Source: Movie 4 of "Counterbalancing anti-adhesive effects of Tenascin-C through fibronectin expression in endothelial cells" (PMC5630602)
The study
The authors culture human endothelial cells, mainly HUVECs (human umbilical vein endothelial cells), on surfaces with or without the matrix protein tenascin-C (TNC). They examine adhesion, migration, fibronectin expression and matrix assembly, and the behaviour of fresh cells on the matrices left behind.

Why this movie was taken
It is the control of a pair. HUVECs were grown on non-coated dishes (no TNC) and removed, leaving their decellularised matrix. Naive HUVECs, not previously grown on TNC, were then plated on it; the companion movie uses matrix from cells grown on TNC. Single panel: phase contrast in grey with a green overlay. The legend does not say what green reports; the methods mention fluorescently labelled cells for tracking, without naming the label. Images every 5 min for 24 h, described as starting from seeding; 288 frames. No clock or scale bar is visible in the first and last frames. The identification follows the file order and caption; no label in those frames confirms it.

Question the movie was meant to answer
How do naive endothelial cells spread, move and arrange themselves on a control HUVEC-derived matrix over a day?

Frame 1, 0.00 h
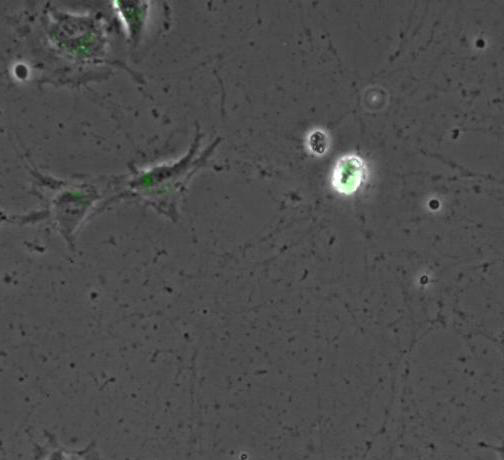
Endothelial cells build the matrix they stand on: they secrete fibronectin, pull it into fibrils through α5β1 and other integrins, and grip those fibrils through focal adhesions tied to actomyosin. In a vessel this anchors a flat, continuous lining. Here the builders have been removed, and naive HUVECs meet what they left behind, made without tenascin-C. The experiment asks how firmly that matrix lets newcomers spread, how fast they crawl, and whether they gather into contacts, as the baseline for the TNC-derived matrix.

The population is sparse and at mixed stages of adhesion. Several cells are already flat, with tapered processes; two neighbours appear to touch or nearly touch through thin extensions. Spreading usually takes tens of minutes or more, so these cells probably attached before the first image. One labelled cell is still round and strongly refractile, so it is weakly spread; late attachment, mitotic rounding or dying could each explain it, and later frames should decide. The smaller, granular, unlabelled sphere beside it is probably a dead cell or fragment. Faint threads and specks across the cell-free surface are probably matrix and cell remnants, though phase contrast cannot identify fibronectin. The label is patchy inside the cells, suggesting vesicular dye, but its identity is unstated.

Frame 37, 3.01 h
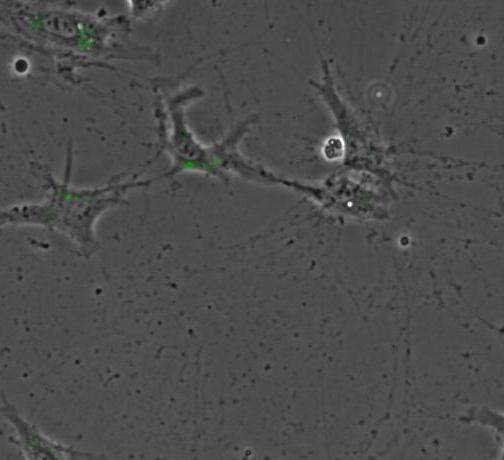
The rounded labelled cell becomes two cells, most simply through a mitosis already finishing when imaging began. Threads radiate from it at the start, as retraction fibres would, and it is still round at 0.5 h. It flattens as a single patch by 0.67 h, and a refractile seam crosses that patch only from 0.92 h. Two territories are clear by 1 h and then diverge, one extending a long process away from the other. No cleavage into separate spheres is seen, so two late-attaching cells stuck together remain a real alternative. In other cells, daughters respread along retraction fibres into their mother's footprint (PMC7614879), which would explain the speed. The label signal falls more than fivefold during flattening, probably because dye and scattered light spread over a larger, thinner area.

The nearer apparent daughter and the neighbouring cell extend processes toward each other, appearing to meet at about 2.5 h and forming a thicker bridge by 3 h. Meanwhile that neighbour's body shifts toward the pair, drawing its older contact into a thin strand, probably through actomyosin tension. A cell chain is emerging, though junctions cannot be confirmed. The granular sphere never spreads, supporting a dead cell or fragment.

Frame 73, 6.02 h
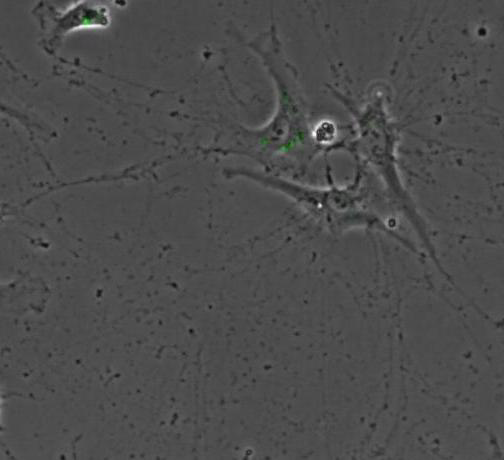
The matrix lets these cells grip, pull and release, and the emerging chain comes apart. The labelled neighbour of the probable daughters advances about a cell-body length: it spreads a broad, thin lamella toward them at 4–5 h, probably driven by Rac and Arp2/3 actin assembly, then draws in its rear process between 5.5 and 6 h. The cell on its other side crawls away, and their shared strand is left as a beaded thread. Some threads on this surface are therefore freshly shed retraction fibres, not only inherited matrix.

The bridge between the neighbour and the nearer daughter lasts to about 5 h; by 5.5 h the daughter's process ends freely. Any junction there was reversible, though VE-cadherin is not shown. The probable daughters now show separate nuclei and elongated bodies, so they are two cells rather than one folded cell, although this does not tell sisters from a late-attaching doublet. They draw apart but remain linked by thin strands, probably retraction fibres between them, and their tapered ends still lie close together.

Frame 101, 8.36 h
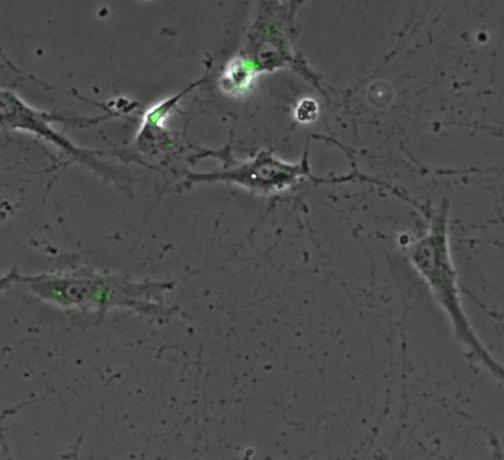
The cells keep crawling and making brief contacts, but no stable group forms. The labelled neighbour of the probable daughters sends a long process along the beaded trail from 6.44 h, suggesting that shed fibres or adhesive residue can guide protrusion. By 7.6 h that process meets an unlabelled cell arriving from the opposite side. It then thins and is withdrawn, and by 8.36 h the neighbour has moved away. This order suits contact inhibition of locomotion, in which touching locally favours RhoA-driven contraction over Rac protrusion, though ordinary rear release could look the same.

The nearer daughter forks its front and touches the neighbour's process by 7.94 h, but this contact is also lost. Its sister moves farther off, yet a thin strand still joins them. A compact cell with one bright clump of label enters from the field's edge, and by 8.28 h stretches a process toward the departing neighbour. Another labelled cell leads with a flat lamella into the open surface.

A round, labelled body lies beside the neighbour only in the 8.36 h image, and similar bodies appear for single images at 6.52 and 6.61 h. They are probably unattached cells drifting over the matrix, so not every seeded cell has gripped it.

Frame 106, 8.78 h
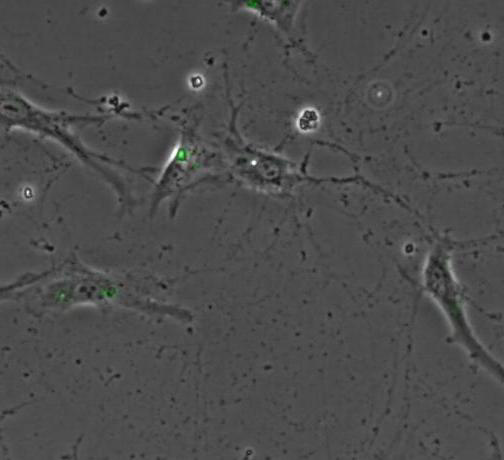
The nearer daughter goes through a rapid cycle of contraction and respreading, probably a burst of RhoA/ROCK-driven actomyosin tension followed by renewed Rac-driven protrusion. It pulls into a compact, spiky shape at 8.45 h, flattens again by 8.61 h and sends up a slender new process by 8.78 h. Recovery this quick suggests that many of its matrix adhesions held.

The compact, strongly labelled cell beside it loses its stretched link to the departing neighbour between 8.45 and 8.53 h, then spreads toward the daughter. Their thin margins meet or overlap from 8.61 h, a broader contact than the earlier thread-like ones, though no junction is shown. The neighbour leaves almost entirely, and a small refractile body at its retracting tip stays behind, perhaps a shed fragment or captured debris.

The sister withdraws its upper process, still tethered by a thin strand. The rounded labelled body leaves within one frame, supporting a loosely attached or floating cell; a similar one passes at 8.45 h.

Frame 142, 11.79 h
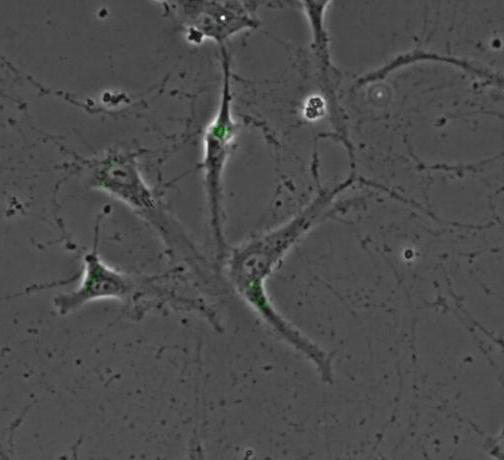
The cells trade contacts and reorganise into a loose, interlaced group. The nearer daughter, recognisable by its small refractile inclusion, migrates away from the compact labelled cell, so their broad overlap did not mature into a stable attachment. The compact cell is pulled about but travels little, its label clump ending only about 1.3 rounded-cell diameters from where it began. From 9.28 h it holds a process against an elongated cell on its other side, becomes three-pronged by 11.29 h, then drops that link and turns bipolar, with its upper process reaching the daughter again. Tension probably concentrates along whichever processes grip best.

The lower labelled cell pulls in its rear by 9.28 h and crawls forward, fanning out protrusions at 10.79 h as a follower touches its tail. By 11.79 h its new arm ends at the branched trail the nearer daughter left, where a process from another cell also seems to arrive. This supports guidance by shed adhesive fibres, though coincidence is possible. The sister has left, yet that trail persists without either daughter, so the tether was largely substrate-attached. Junctions remain unproven.

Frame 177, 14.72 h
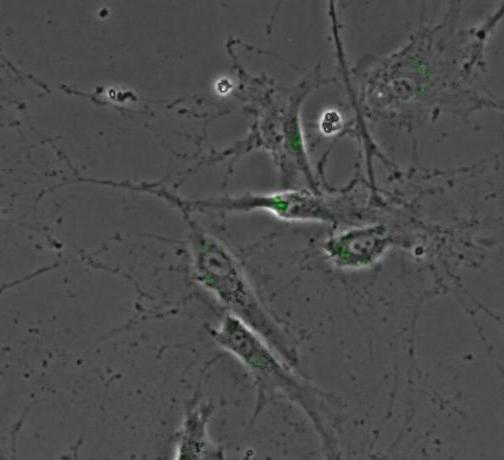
The cells settle competing pulls by releasing one end and committing to the other, and this draws several of them closer. The lower labelled cell keeps two rival ends until 13.71 h, with an arm along the branched trail and a long tail opposite. By 14.22 h the tail is gone and the body has recoiled toward the arm. Adhesion at the trail probably outlasted that at the tail, where actomyosin tension and integrin turnover freed it.

The compact cell now travels farther, about 2.7 rounded-cell diameters. It loses its upper contact by 12.79 h, presses against the lower cell, then contracts by 13.71 h and repolarises roughly crosswise. Contact may have redirected it, although spontaneous turning is possible.

The elongated cell and the follower, which had pulled in to a small pronged shape at 11.79 h, come to lie side by side and advance the same way, suggesting mutual or trail guidance. Other labelled cells spread in from above. One passes the nearer daughter, whose refractile inclusion stays behind at the field's edge, so this is a different cell. The group is denser, but persistent junctions are still not evident.

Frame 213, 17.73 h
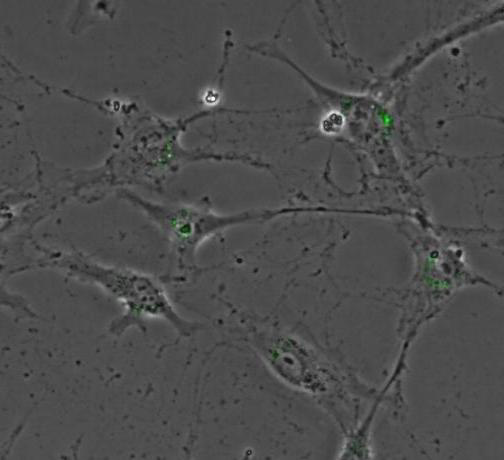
The migrating cells break the dense group apart again, but long processes keep them loosely linked. The compact cell, marked by its single bright inclusion of label, and the newly arrived labelled cell above it both extend arms to the same trail by 15.22 h, then move that way, losing their direct contact after 15.72 h. The inclusion-bearing cell travels mostly after 16.22 h, drawing its rear into a long, thin process. Its body probably advances faster than its rear adhesions turn over.

A newcomer climbs from below and touches the rear of the paired cells by 15.72 h. It compacts by 16.22 h, repolarises crosswise by 16.72 h and crawls away, the clearest sequence yet suggesting contact inhibition of locomotion. The pair keeps its shared direction.

Another labelled cell descends along a route earlier occupied by a thin process, again suggesting guidance. By 17.73 h several cells on that side meet through slender processes in an open chain. This resembles a loose network more than a monolayer, and stable junctions remain unshown.

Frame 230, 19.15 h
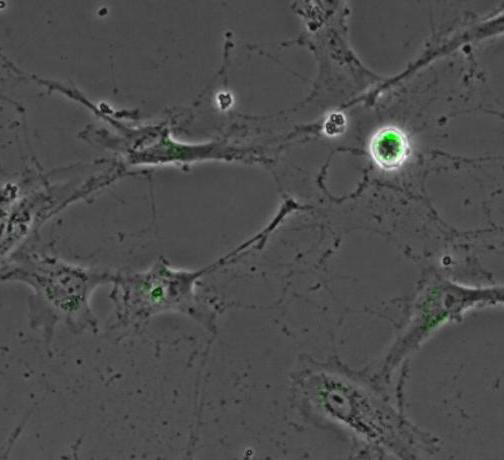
A flat labelled cell probably enters mitosis, releasing most of its grip on the matrix. It withdraws its upper process by 18.23 h, narrows into a column by 18.65 h, then becomes a smooth, refractile sphere between 18.90 and 19.15 h. Mitotic rounding usually combines focal-adhesion disassembly with cortical myosin tension and osmotic swelling. Small knobs on its margin at 18.98 h are nearly gone by 19.15 h, so they are probably the stubs of retracting processes rather than apoptotic blebs, but division must confirm it. Its label signal more than doubles as it rounds, supporting the geometric explanation for the earlier dimming.

The inclusion-bearing cell's long rear process shifts its end to this cell's lower margin by 18.65 h and thickens there by 18.90 h. As the cell rounds, the process comes free and recoils, suggesting that it gripped that cell or matrix beneath it.

The inclusion-bearing cell also gains, then loses, a link to the upper labelled cell, while meeting the lower-left cell by 19.15 h. The upper cell repolarises sideways along an existing trail. Contacts thus keep turning over.

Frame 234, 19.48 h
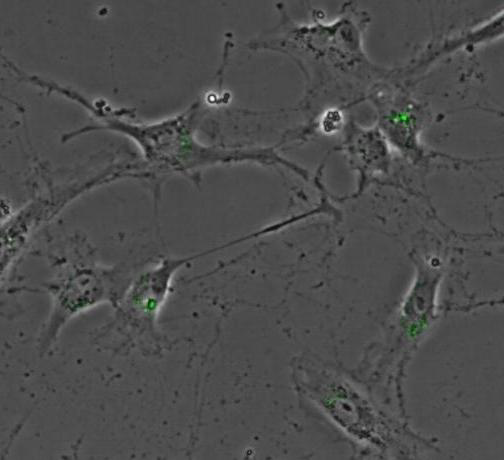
The rounded cell divides, confirming mitosis. It stays spherical at 19.23 h and has cleaved into two spheres by 19.32 h. In the next ten minutes both daughters flatten, with a refractile cleft between them. A RhoA-driven actomyosin ring probably made the cut, after which integrin adhesion and Rac-driven protrusion resumed. The round cell near the start never showed this two-sphere stage, so its division remains an inference. Both daughters' corners run into existing trails, so retained fibres probably guide respreading. One daughter holds about four-fifths of the label at cleavage and nearly all of it once flat; the label was already concentrated on one side of the mother, which suits vesicles divided by position.

The inclusion-bearing cell's recoiled process re-extends to the looped trail beside the daughters, so it was not merely a passive retracting rear. An arm from the upper-left labelled cell converges there too by 19.48 h.

The labelled cell below the daughters releases its broad sideways arm by 19.32 h, leaving a thread, and elongates toward them, consistent with repolarisation once tension shifted to its other grips.

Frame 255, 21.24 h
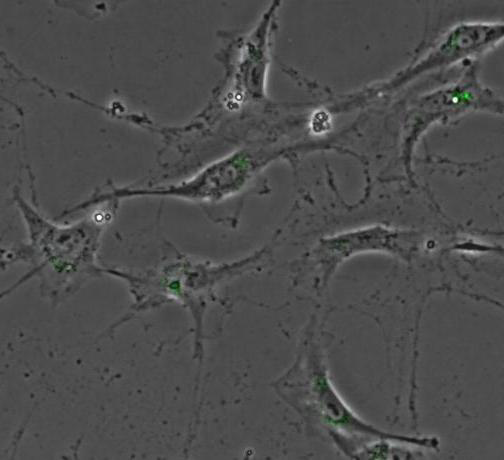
The inclusion-bearing cell probably loses the tip of its long process as a living, anucleate fragment. The link to the cell body thins by 19.74 h and is gone by 19.82 h, while the dark tip still hangs from the arm of the upper-left cell that had converged there. It leaves that arm by 19.99 h as a free spindle beyond the looped trail, then alternates between spindle and triangle and travels about three rounded-cell diameters by 21.24 h. Cell fragments elsewhere can crawl without a nucleus because they retain actin, myosin and adhesions; drag by an unseen thread is less likely, and the arm could have supplied some of the fragment. The cell body meanwhile keeps sending an arm along the old trail.

The daughters separate quickly. The weakly labelled one compacts at 20.40 h, crosses the loop by 20.66 h and elongates; its brighter sister stretches out, then shortens its tail. The loop persists after the weakly labelled daughter leaves it, and the upper-left labelled cell re-extends along it, supporting substrate-attached guidance.

The labelled cell below the daughters reverses: it frees its upper end, rounds partly at 20.07 h, then spreads alongside a lower labelled cell. Its earlier elongation did not fix its polarity.

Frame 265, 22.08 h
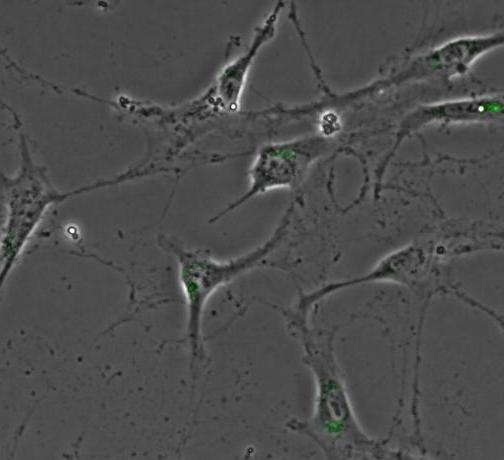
The cells still advance by stretching and then freeing their trailing grips. The upper-left labelled cell keeps its long rear process against the leftmost cell while both bodies move apart, until it pulls in most of that process between 21.66 and 21.83 h. Its body then compacts and shifts faster toward the loop, so rear adhesion was probably holding back actomyosin-driven movement. A thin thread stays in the process's place, and the leftmost cell's arm runs along it at 22.08 h, again suggesting guidance by shed adhesive residue.

The probable inclusion-bearing cell loses its link to the leftmost cell by 21.41 h, grows a club-tipped arm by 21.66 h, then withdraws it by 22.08 h, leaving two opposing grips. The probable weakly labelled daughter and the cell below touch around 21.66 h, separate by 21.83 h as the lower cell retracts and spreads, then meet again by 22.08 h. Release therefore does not prevent recontact, and stable junctions remain unproven. The spindle fragment is no longer in view.

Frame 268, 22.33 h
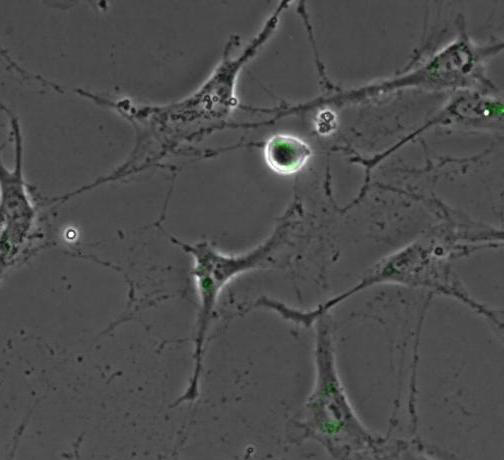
The upper-left labelled cell probably enters mitosis: it draws in its free process by 22.16 h, loses its broad attachment by 22.33 h and becomes a smooth, refractile sphere. As before, cortical myosin tension, adhesion disassembly and swelling probably drive the rounding. The lack of blebs argues against apoptosis, but a transient contraction is possible until it cleaves. Its earlier compaction near the loop may therefore have been pre-mitotic retraction rather than the faster migration I inferred. Threads still reach toward it, and some may be retraction fibres that will guide respreading.

The leftmost cell drops its arm by 22.24 h, leaving the thread behind. The most brightly labelled cell swings its process onto the loop and straightens it, probably under tension against that grip. Below, the probable weakly labelled daughter extends past its contact with the lower cell along a faint trail, so touching there does not halt protrusion.

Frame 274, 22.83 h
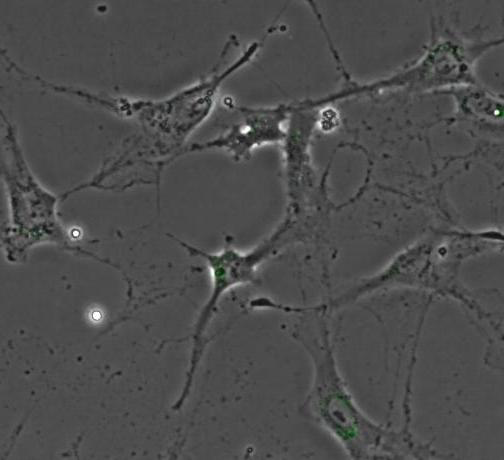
The upper-left labelled cell divides, ruling out a transient contraction and supporting pre-mitotic retraction as the reason for its earlier compaction. It stays spherical through 22.49 h, elongates by 22.58 h, probably in anaphase, and has cleaved by 22.66 h, presumably by RhoA-driven actomyosin ring closure. Both daughters carry label, so its vesicle-like signal is shared more evenly than in the previous division. They flatten within ten minutes. One spreads along the thread toward the upper-left granular cell; the other lengthens until its lower end meets the three-pronged cell's waiting arm. Retained fibres probably guide the first, but neither contact proves a junction.

The most brightly labelled cell releases the loop by 22.58 h. The loop relaxes from angular to rounded yet persists, confirming that it had been under tension and remains attached to the substrate. The granular cell also frees its upper process, leaving a beaded thread. Below, the probable weakly labelled daughter's arm thins behind a thickened tip, while the lower cell broadens its front.

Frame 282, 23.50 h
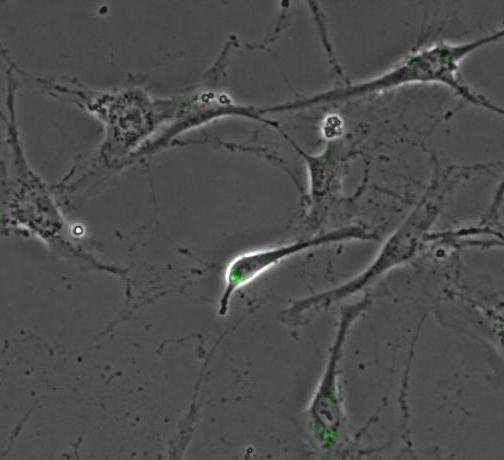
The three-pronged cell resolves its competing pulls into one axis, probably as adhesion along its growing arm outlasts that at its other ends. It loses its small side prong by 23.08 h and slides its arm past the newborn daughter, reaching the margin of the probable weakly labelled daughter by about 23.25 h. Its tail thins, then recoils between 23.41 and 23.50 h, leaving a trail. Its label brightens as the body thickens, consistent with geometry; rear release is the simplest reading, though early mitotic rounding is possible.

The two newest daughters draw apart, their bridge narrowing steadily after 23.16 h to a thread. One elongates alongside the granular cell; the other shortens away from the three-pronged cell and settles against the persisting loop, so that contact was also brief.

The weakly labelled daughter's club tip flattens into a broad end by 23.16 h, suggesting renewed protrusion. The lower cell loses its wide front, partly rounds, then sends a narrow process to that neighbour by 23.41 h, showing rapid repolarisation.

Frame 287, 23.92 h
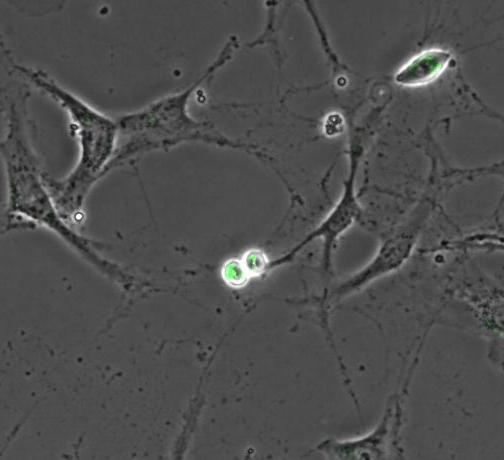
The three-pronged cell divides, so its tail recoil and brightening were mitotic retraction, not the rear release I favoured. This is the inclusion-bearing cell that has crawled through the group since about 6 h, so frequent turning and contact did not stop it cycling. It withdraws its long arm as well, is almost spherical by 23.67 h and cleaves between 23.83 and 23.92 h, presumably by actomyosin ring closure. Both daughters carry label, but the one on the side of the old inclusion takes about three-quarters, as expected if the vesicle clump is divided by position.

The upper labelled cell, whose long process reached toward the granular cell, loses that grip by 23.75 h and shortens within ten minutes into a refractile spindle ringed by threads. It is probably entering mitosis, though contraction alone remains possible.

The daughter beside the loop loses the bridge to its sister by 23.67 h, then elongates and branches. One arm follows the path of the dividing cell's withdrawn arm, reaching the new daughters and supporting guidance by retained fibres. The lower cell recoils from its neighbour, leaving a thread. After a day, cells on this control matrix still spread, crawl and divide, with contacts turning over in a loose network rather than a monolayer.

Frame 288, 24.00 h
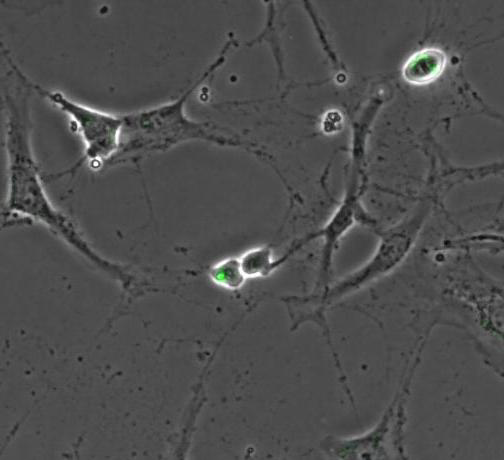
The newest daughters regain their grip within five minutes of cleavage, as after the earlier divisions: the two smooth spheres become flatter and angular, one drawn to a point along the outer thread and the other toward its neighbour's arm. Integrin re-engagement along retained fibres probably drives this. One daughter keeps a bright spot of label while the other's almost vanishes, suggesting unequal vesicle inheritance, with flattening adding to the dimming.

The upper labelled cell shortens from a spindle into a smooth oval without blebs, making mitotic entry more likely, though cleavage is not seen before the movie ends.

The granular cell abruptly contracts, pulling its lower sheet away from the leftmost cell and leaving branched threads. A refractile bead travels with the retracting edge, so it was probably stuck to that cell. A burst of actomyosin tension or pre-mitotic retraction would fit. Meanwhile the branched daughter by the loop broadens its lower end into a fan, so neighbouring cells protrude and retract independently to the end.

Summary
Endothelial cells move by gripping matrix through integrins, probably pushing fronts out with actin and freeing rears with actomyosin tension. Here naive HUVECs, mostly flat by the first frame, cycled through those steps for a day. Neighbours linked into a chain by 3 h, but it came apart by 6 h. Contacts then kept forming and breaking, and retracting cells left persistent threads that later protrusions often followed. A denser group gathered by 14.7 h and loosened into an open network by 17.7 h. Some cells repolarised after touching, suggesting contact inhibition of locomotion, but others extended past contacts. A round cell became two near 1 h, by a division already under way or as a late-attaching doublet. Three divisions were clear: at about 19.3, 22.7 and 23.9 h. Each mother withdrew its processes, rounded and cleaved into two; daughters began regaining grip within about ten minutes, probably along retained fibres. Another cell was probably entering mitosis at 24 h.

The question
The movie answers it partly. On this presumed control matrix, the cells stayed spread, crawled with frequent changes of polarity and divided. One cell followed by its label clump from 8.3 to 23.5 h covered roughly 19 rounded-cell diameters in half-hour steps but ended only about 5 from its start, so it moved much and persisted little. The cells arranged themselves as a loose, changing network, not a stable monolayer. The frames at 8.78, 19.15 and 24.00 h show this best, with flat or elongated cells, thin contacts and open surface persisting. Initial spreading is largely missed because most cells are already flat at 0.00 h; respreading after mitosis shows only that the surface supports it. In the companion movie on TNC-derived matrix, cells instead align into a thick multicellular cord by about 18 h. That contrast is striking, but it rests on one small field each, with apparently more cells at the companion's start. Fibronectin and junctions are not identified in either movie, so the cause needs staining and replicate tracks.

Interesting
First, cells may guide one another with shed adhesive residue. The loop beside the cell rounding at 19.15 h outlasted its visitors, and several processes joined it. Elsewhere, epithelial cells leave long-lived footprints containing fibronectin and laminin that steer later movement (PMC8257581). I am moderately confident of guidance here; inherited matrix or chance could contribute. Label membrane, integrin and fibronectin, then compare tracks with randomised trails, or ablate trails ahead of cells.

Second, clear divisions clustered after 19 h. Replating may have partly synchronised cell-cycle re-entry, but confidence is low with so few cells and with migration through the field. Follow a FUCCI cell-cycle reporter across many fields, with EdU pulses for S phase.

Third, daughters inherited label unequally at 19.3 and 23.9 h, with about four-fifths and three-quarters in one daughter at cleavage, but nearly evenly at 22.7 h once flat. If the label is vesicular, position in the mother may decide its partitioning, so label loss need not mean a different cell origin. I am fairly confident of both inequalities, less so of the cause, since cell thickness also changes the signal. Use confocal imaging with a lysosome marker and a nuclear lineage label.

